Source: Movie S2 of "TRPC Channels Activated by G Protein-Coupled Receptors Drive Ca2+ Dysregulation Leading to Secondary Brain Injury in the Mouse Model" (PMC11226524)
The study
The authors use mice lacking TRPC cation channels, which can be opened downstream of Gq-coupled receptors such as the glutamate receptor mGluR1, to test whether these channels affect calcium load and brain injury. Part of the work images calcium in acute cerebellar slices.

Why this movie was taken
It is the Trpc3-knockout half of a comparison with wildtype (Movie S1). A 400 µm parasagittal slice from an adult (6-8 week) mouse is superfused with 4 mM glutamate for 5 min. Purkinje neurons express the calcium reporter GCaMP5g (brighter when calcium rises), delivered by AAV injection at postnatal day 3. Single confocal field in pseudocolour, with the baseline just before glutamate subtracted; the colour scale is not given, but appears to run from black/blue through white to red. Labels: PL, Purkinje neuron layer (somata); ML, molecular layer (dendrites). One image every 10 s; file frames repeat. No clock is printed, and glutamate onset and washout are not marked. The labelled opening frame may be a title still rather than the first time point. Scale bar 100 µm.

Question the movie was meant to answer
Without TRPC3, does calcium signal change during glutamate, where (somata or dendrites), and how does it evolve over time?

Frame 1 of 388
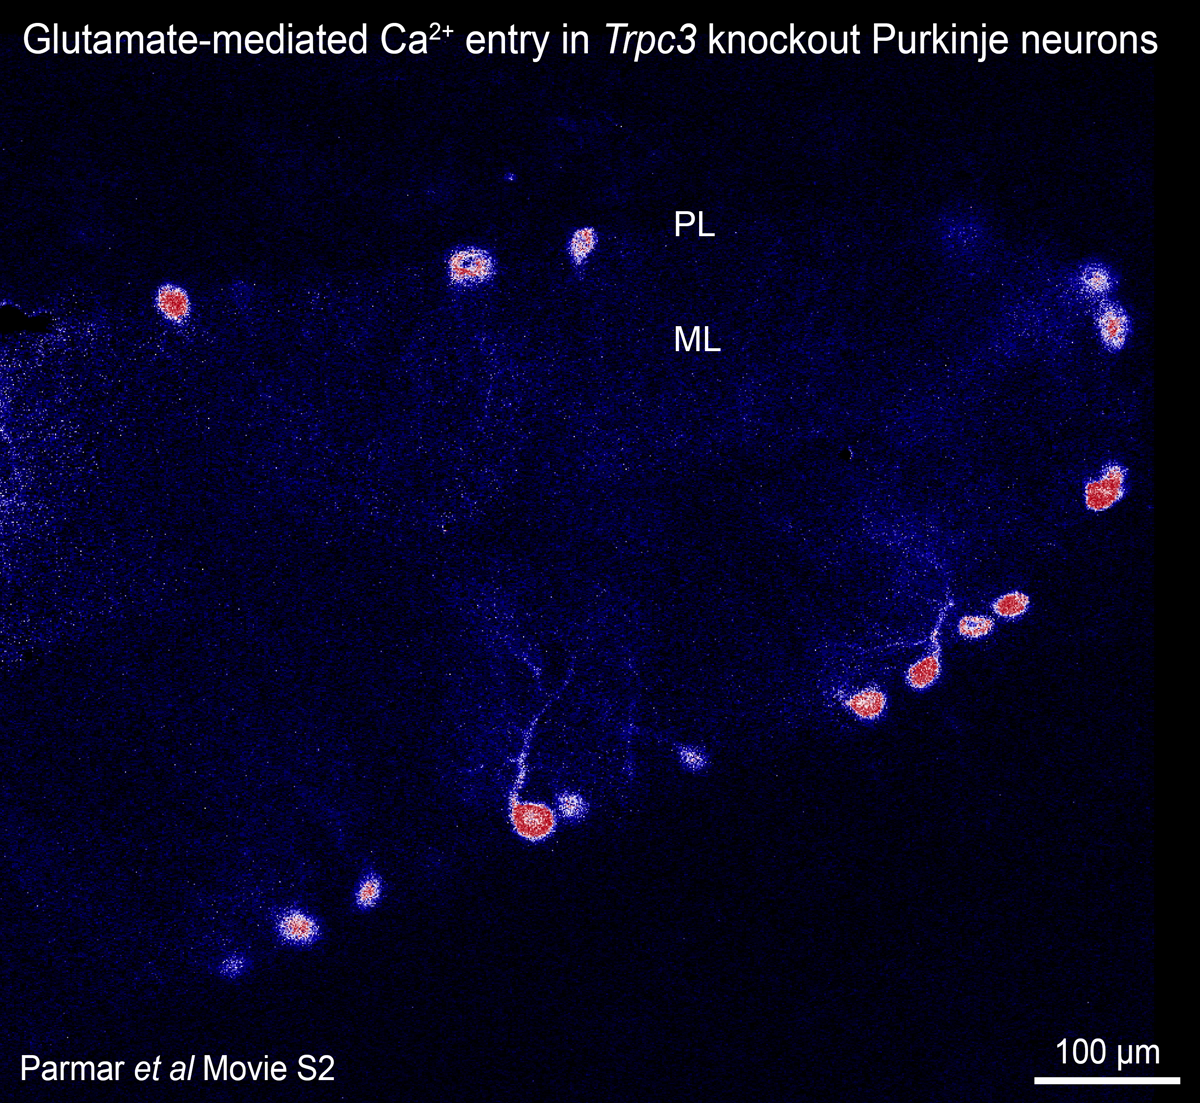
Purkinje neurons, the output cells of the cerebellar cortex, line both sides of a fold here: about sixteen reporter-positive somata trace the Purkinje layer and curve around its end, with dendrites directed into the shared molecular layer. The sparse labelling probably reflects which cells the AAV reached. Normally, parallel and climbing fibres release glutamate onto these dendrites. AMPA receptors depolarise the cell and open voltage-gated calcium channels, while mGluR1, through Gq and phospholipase C, drives IP3-mediated store release and opens TRPC3, which carries a slow cation current including calcium. Sustained 4 mM glutamate far exceeds ordinary signalling and mimics excitotoxic overload; this knockout tests how much calcium rises without TRPC3.

GCaMP signal is concentrated in somata, varying from cell to cell. Two neurons show a primary dendrite and thin branches, but most arbors are barely above background. A few somata have dimmer centres, consistent with reporter excluded from the nucleus; others look filled, through section depth or nuclear reporter.

I can't call this rest. A baseline-subtracted resting image should be nearly dark, so this labelled frame is either an unsubtracted still showing expression plus resting calcium, or a still from the glutamate response. Later frames must decide.

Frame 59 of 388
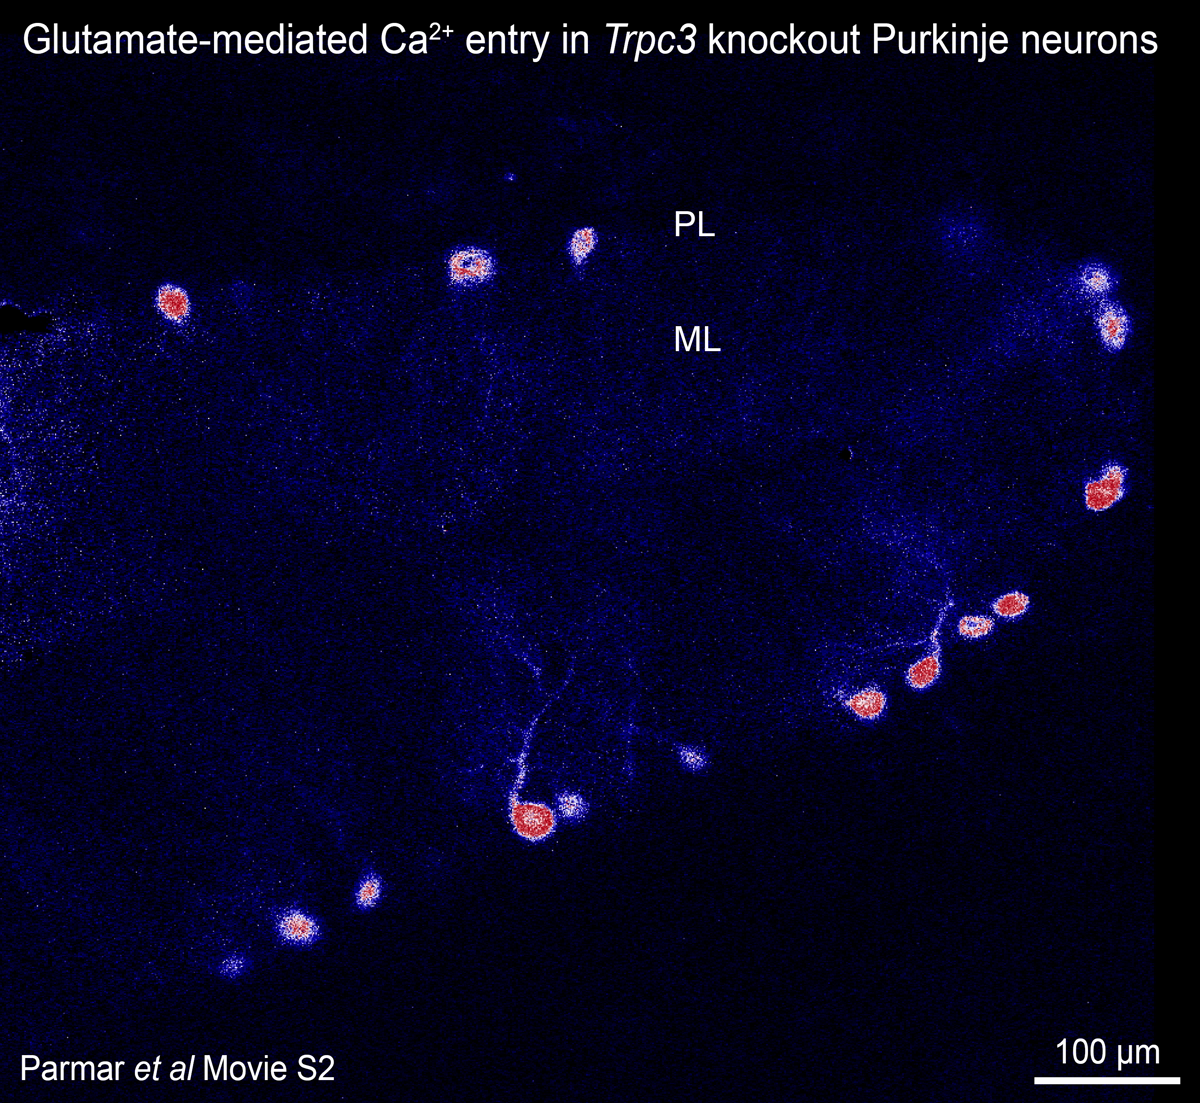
The Purkinje neurons show no calcium change over this interval, but this says nothing about whether their calcium is stable. Every soma, the two visible primary dendrites and even the grain of the background match the opening frame. Separate scans taken 10 s apart would differ at least in photon noise, so this is almost certainly one image held as a title still, with little or no experimental time passing.

The unchanged signal therefore cannot be read as a sustained glutamate plateau, nor as evidence that knockout cells fail to respond. The pattern of bright somata and faint arbors still combines reporter amount, focal depth and calcium level. The test will come when the labels give way to live frames: if the somata go dark there, this still was not the subtracted baseline, and any rise from that point can be credited to glutamate.

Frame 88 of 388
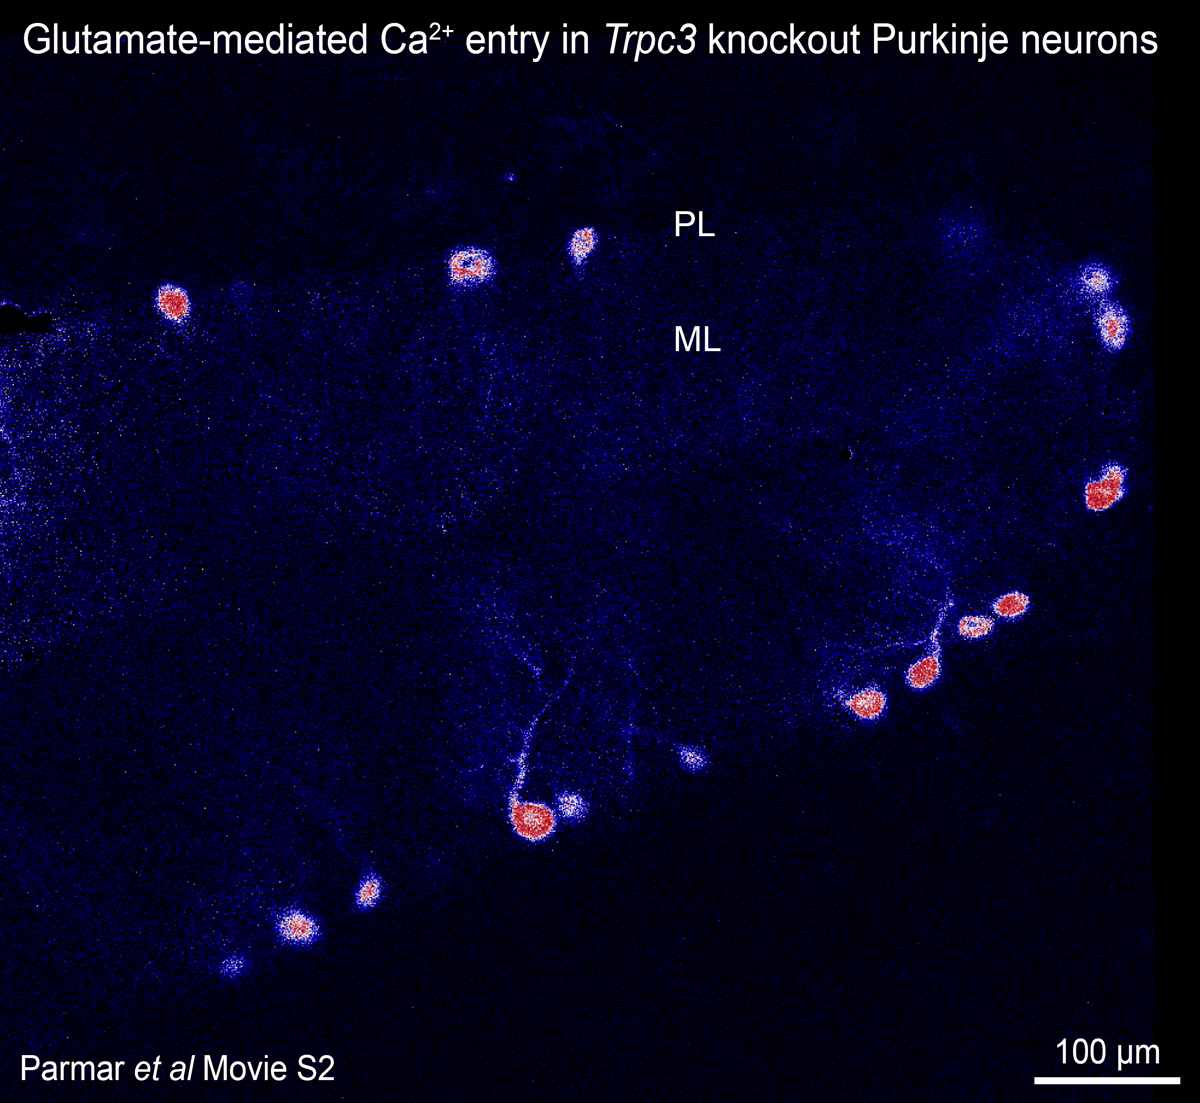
The Purkinje neurons still show no calcium change: each soma, the two visible primary dendrites and the speckle around them match the previous frame, and the labels remain. This supports reading the opening as one held image, so it gives no information about how knockout cells handle glutamate over time, and the 10 s sampling interval cannot be applied to it. Whether the somatic signal here is resting reporter fluorescence or part of a glutamate response remains open until live frames begin.

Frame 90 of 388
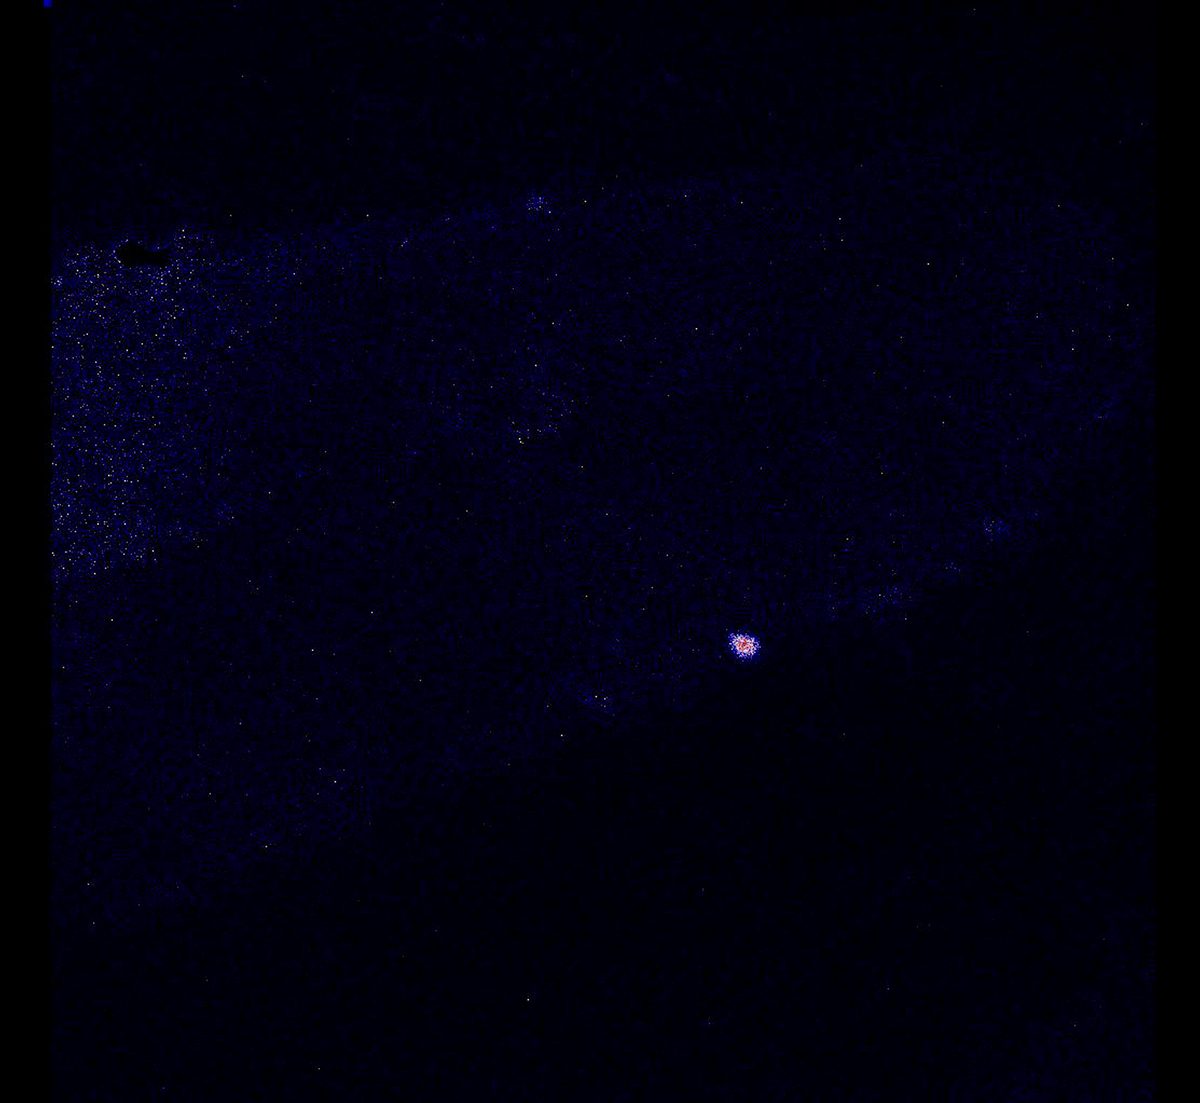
Live recording has begun, and nearly all the Purkinje neurons sit close to their subtracted calcium baseline. Most previously bright somata have nearly vanished and no dendritic arbor stands out. This is not calcium collapsing: the still has given way to data at a slightly different framing. The still was therefore not a subtracted resting image, though it could be raw fluorescence or a glutamate-period image.

One soma on the lower bank stands well above its baseline. From its place in the row, it is probably the faint cell between the two neurons with visible dendrites. Its neighbours stay quiet, so either this cell is active on its own, through spontaneous firing and voltage-gated calcium entry or store release, or it is unusually quick to respond to glutamate. Slicing injury is another possibility. In this knockout, TRPC3 cannot be the source. With onset unmarked and one time point, I can't choose; recovery or recruitment of neighbours would help.

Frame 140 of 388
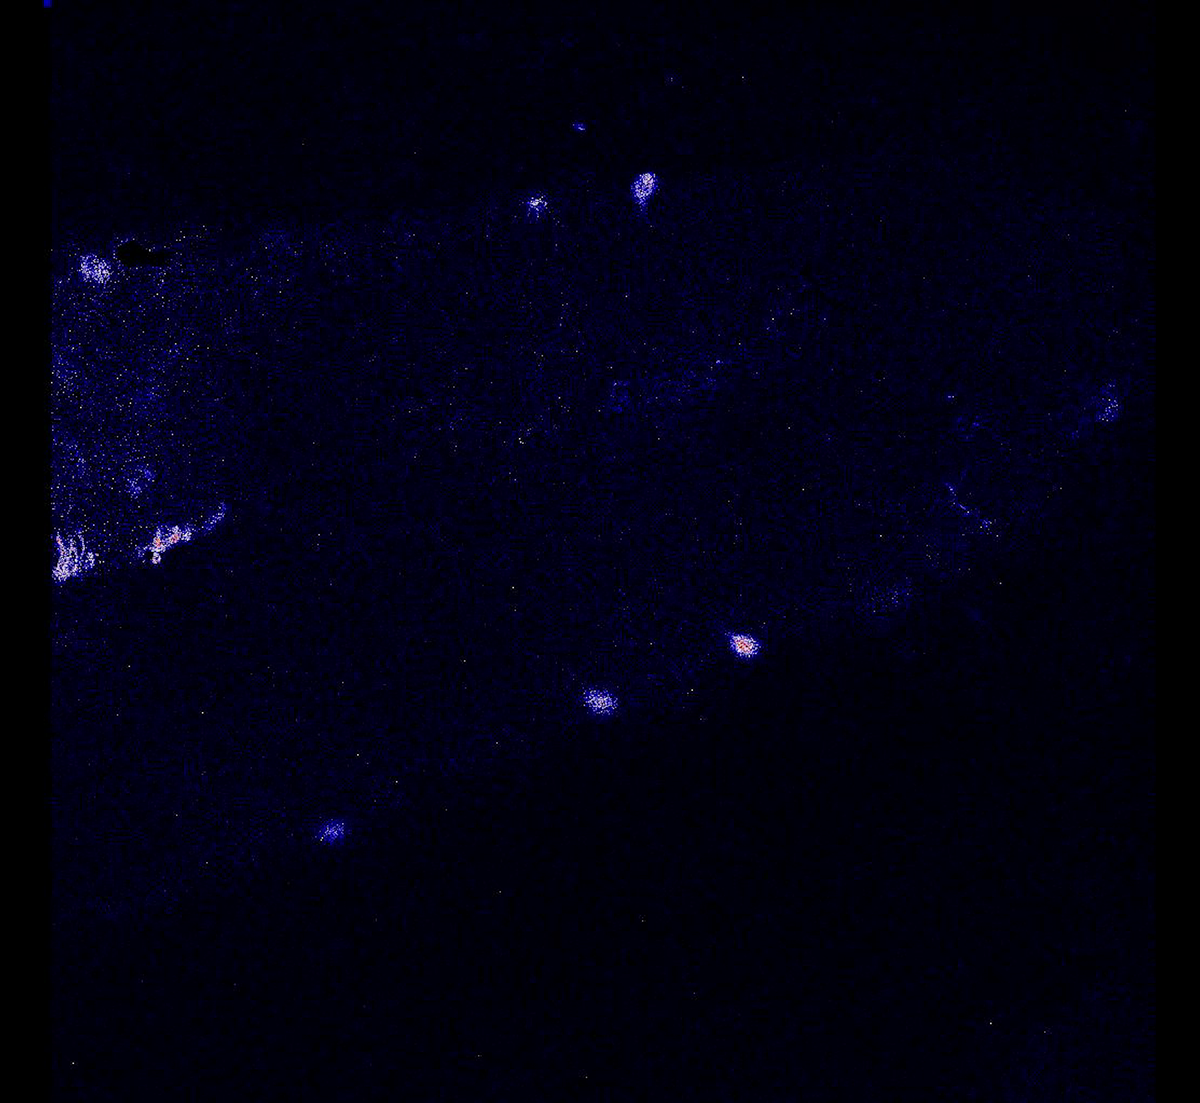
Calcium is now rising in a widening set of knockout Purkinje neurons, so losing TRPC3 has not abolished this response. The strongest new rise is dendritic. In the arbor farthest from the fold's end, sharp branch tips light along the pial edge of the molecular layer about one sampling step before the soma above them, and a faint haze appears along the same edge further in. A thin process near the fold's end lights too.

Somata respond in scattered order: one far along the lower bank begins faintly and strengthens, then somata on both banks and near the fold's end rise almost together. A start at arbor tips and in scattered cells argues against a wave spreading from the early cell. It fits glutamate washing in, perhaps first across the pial surface, although onset is unmarked. AMPA-driven depolarisation with voltage-gated calcium entry, and mGluR1-driven store release, are likely sources; this movie cannot separate them.

The early soma stayed high throughout, making a brief spontaneous transient unlikely; prior activation or injury remains possible.

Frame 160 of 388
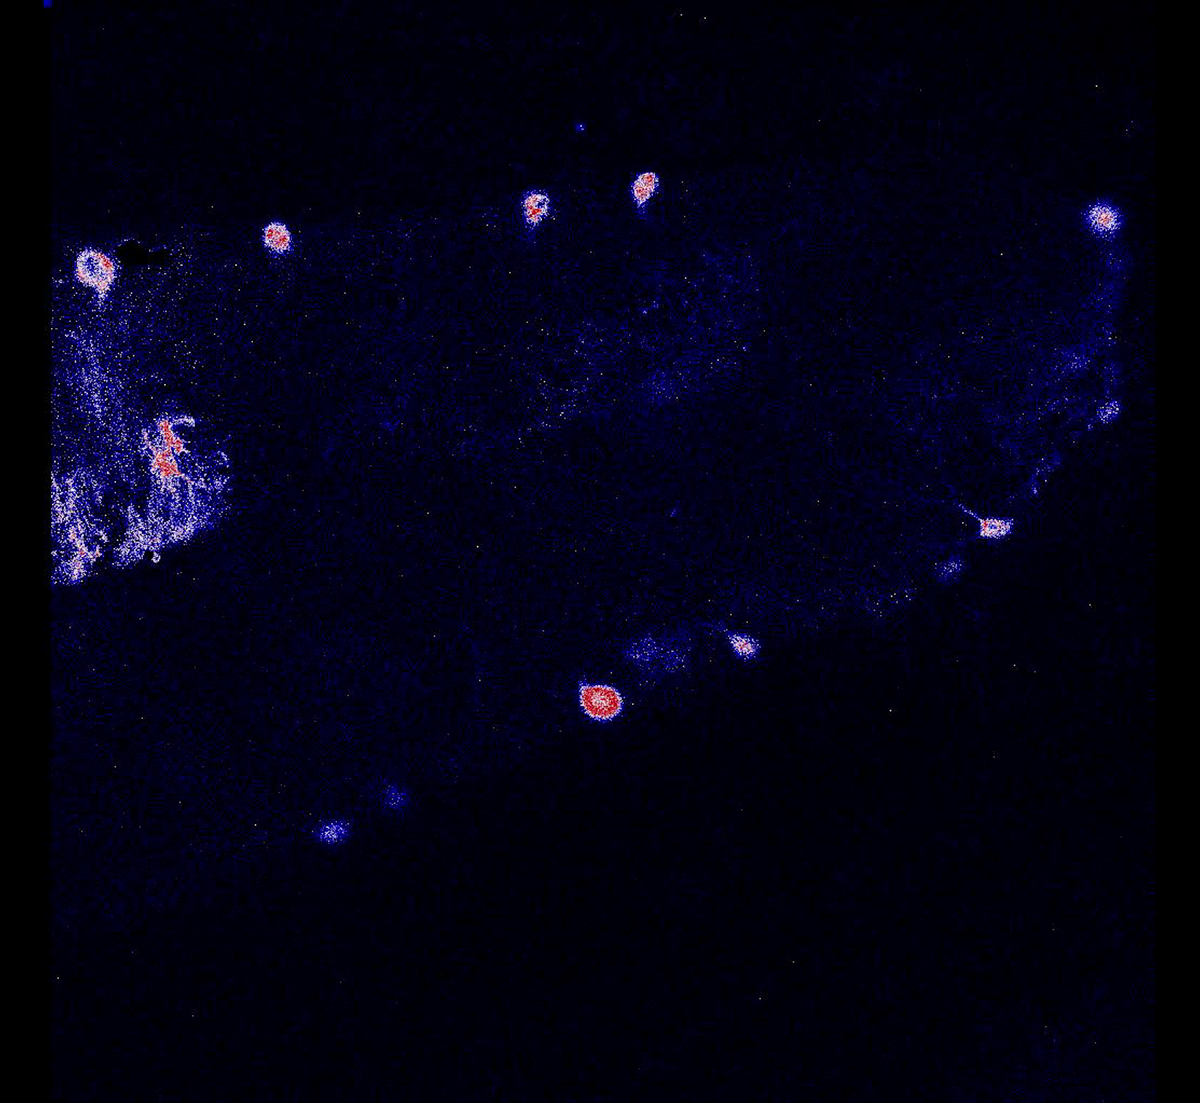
Calcium load in the knockout Purkinje neurons is now strengthening and spreading through their dendrites, so losing TRPC3 spares neither compartment. In the arbor farthest from the fold's end, the signal advances from the branch tips at the pial edge toward the soma by roughly 90 µm in two steps, and a thick branching trunk flares in the latest image. Near the fold's end, a thin process also lit before its soma.

This outside-in spread, at about 4–5 µm per second, is far too slow for an electrical spike. It probably follows glutamate penetrating from the molecular layer's surface, or regenerative IP3-driven store release, with voltage-gated entry adding to either. Yet the soma of that arbor was already bright while the branches between were dark, so it did not wait for the spread to arrive.

Recruitment also continues: an upper-bank soma goes from faint to strong, another appears at the fold's end, and the neuron beside the early responder overtakes it. The early cell does not climb further. Several somata show dimmer centres, so this rise is mainly cytoplasmic. Most other arbors remain faint.

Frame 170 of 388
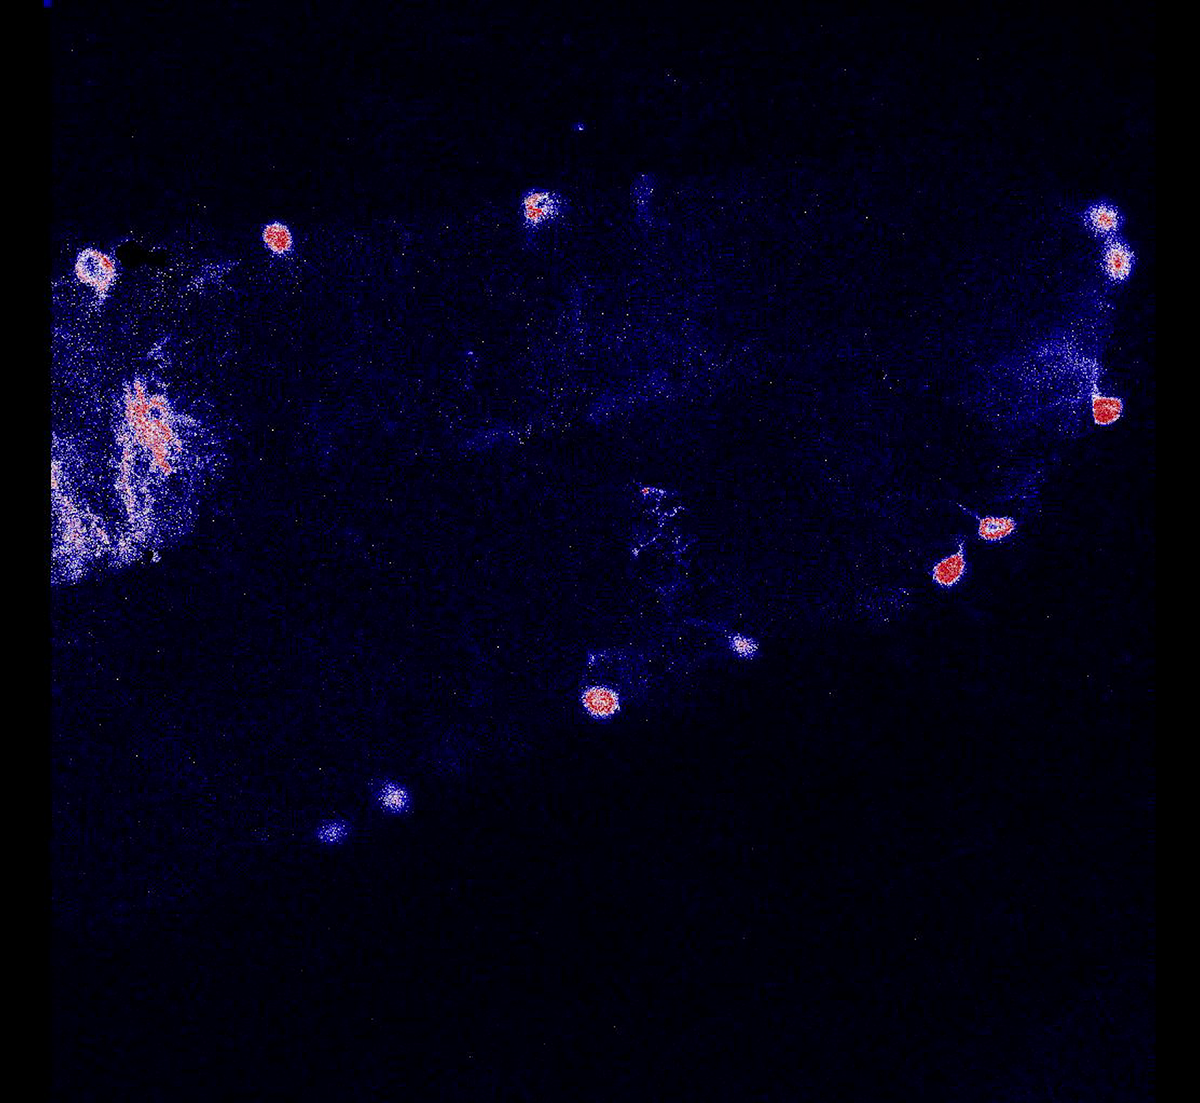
Calcium load is spreading abruptly through the knockout Purkinje neurons around the fold's end. Within one sampling step, two faint somata become strong and a third appears beside an already active cell. One brings up a haze of arbor beside it, another a short primary dendrite. Neighbours igniting together suggests glutamate reaching threshold there, with regenerative voltage-gated entry or store release making each rise steep; 10 s sampling hides their order.

The load is not a uniform plateau. One strong upper-bank soma falls nearly to baseline in the same step, probably because pumps and Na⁺/Ca²⁺ exchange clear calcium once entry stops, perhaps through depolarisation block. A focus shift could contribute.

In the left arbor the signal keeps moving inward: the trunk region broadens toward the soma while the outer streaks soften. Elsewhere, a tuft of fine branches lights in the molecular layer with little visible signal linking it to a soma, so dendritic calcium can rise locally without TRPC3.

